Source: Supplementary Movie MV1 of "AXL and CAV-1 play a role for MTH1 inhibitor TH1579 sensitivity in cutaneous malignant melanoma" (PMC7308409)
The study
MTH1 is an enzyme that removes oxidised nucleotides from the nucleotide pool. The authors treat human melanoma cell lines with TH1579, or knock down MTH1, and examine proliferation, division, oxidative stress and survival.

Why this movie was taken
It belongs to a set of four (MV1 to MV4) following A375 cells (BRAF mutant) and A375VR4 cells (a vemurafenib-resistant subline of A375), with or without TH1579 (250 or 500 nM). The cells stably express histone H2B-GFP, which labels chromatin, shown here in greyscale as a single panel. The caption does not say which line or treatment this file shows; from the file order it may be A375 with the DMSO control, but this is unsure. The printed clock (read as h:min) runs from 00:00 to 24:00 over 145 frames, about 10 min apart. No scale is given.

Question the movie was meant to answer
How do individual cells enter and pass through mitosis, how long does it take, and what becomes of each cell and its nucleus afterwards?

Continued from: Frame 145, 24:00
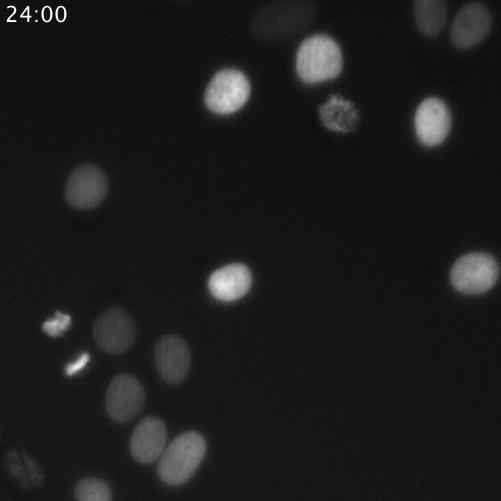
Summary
These melanoma cells cycle between motile interphase and brief mitosis, read through H2B-GFP on their chromatin. Until about 07:00 all stay in interphase, crawling and turning their nuclei. Between about 07:10 and 11:30 the eight parent cells in the field condense their chromosomes and divide into two, giving sixteen daughter nuclei. Most move briskly from condensation through a plate to separation, as expected when kinetochores attach promptly and the spindle checkpoint is soon satisfied. One forms a plate-like band just as early but waits much longer before anaphase.

From about 12:10 to 22:10 the daughters decondense their chromatin, enlarge their nuclei, separate and migrate, mostly making temporary contacts. Some lineages also accumulate several-fold more H2B-GFP while others do not. A second wave begins near the left edge by about 22:40. One cluster cell goes from smooth chromatin at 23:10 through a plate at 23:40 to two masses at 24:00. The dim upper cell has condensed by 24:00, while most others remain in interphase. No death or micronuclei are visible, though some cells leave view.

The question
The movie answers partly. From first visible condensation to separated chromatids, seven of the eight first-wave cells take about 20 to 50 minutes; 10-minute sampling limits precision. The slow upper-right cell takes about 110 minutes (condensed 07:10, plate-like 07:20, undivided 08:50, separated 09:00) and still splits its H2B-GFP equally. All eight first-wave divisions give two daughters (separations 08:30 to 11:30), and those kept in view rebuild smooth-edged nuclei, one deeply notched for several hours and later angular. Cells that re-enter mitosis do so about 14 to 15 hours after birth, matching the 13 to 15 hours reported for control A375 cells (PMC8167853). Second-wave outcomes are cut off. H2B-GFP cannot show spindles, checkpoint state or cytokinesis.

The companion movies MV2 and MV4 look different: many cells there hold scattered, condensed chromatin and then fragment, and one in MV2 stays so from about 05:00 to 09:30 without dividing. MV3 shows ordinary divisions like these. Short bipolar mitoses therefore fit an untreated control, but the caption does not confirm line or treatment.

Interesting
1. Eight cells separate their chromatids within three hours, in a cycle lasting about 14 to 15 hours, and the second wave follows one cycle later. Independent cells would rarely bunch so tightly, so the field is probably partly synchronous, through shared ancestry or replating. Lineage tracking across many fields, plus a FUCCI cell-cycle reporter, would test this.

2. Sisters do not always keep time. The dim upper cell re-enters mitosis just under 14 hours after its birth at 10:20, and the left cluster cell about 14 hours after its birth at 09:00, while both their sisters are still in interphase; the dim edge cell and its probable sister instead enter about 30 minutes apart. Sisters may differ in G1 or G2 length, perhaps through inherited CDK2 activity or p21. Confidence is moderate, because daughters overlap briefly after division. Longer filming with a CDK2 activity sensor would test it.

3. The slow mitosis gives a daughter with a notched nucleus, which later becomes shallower and angular. The notch may come from uneven nuclear reassembly or from cytoskeletal indentation. The shape change is clear, but its link to the delay is only a guess from one cell. Neither daughter re-enters mitosis by 24:00, 15 hours after birth, but that is also true of several daughters of quick mitoses. Lamin and tubulin imaging, and correlating mitotic duration with daughter nuclear shape in many cells, would separate these.

4. Total H2B-GFP rises about six- to sevenfold in the notched nucleus between about 10:30 and 24:00, and several-fold in its sister and the central pair, but barely changes in the bright cell and the dim edge cell. DNA replication alone could at most double it, so reporter expression probably increased in some lineages. Brightness should not be read as DNA content here without a separate DNA stain.

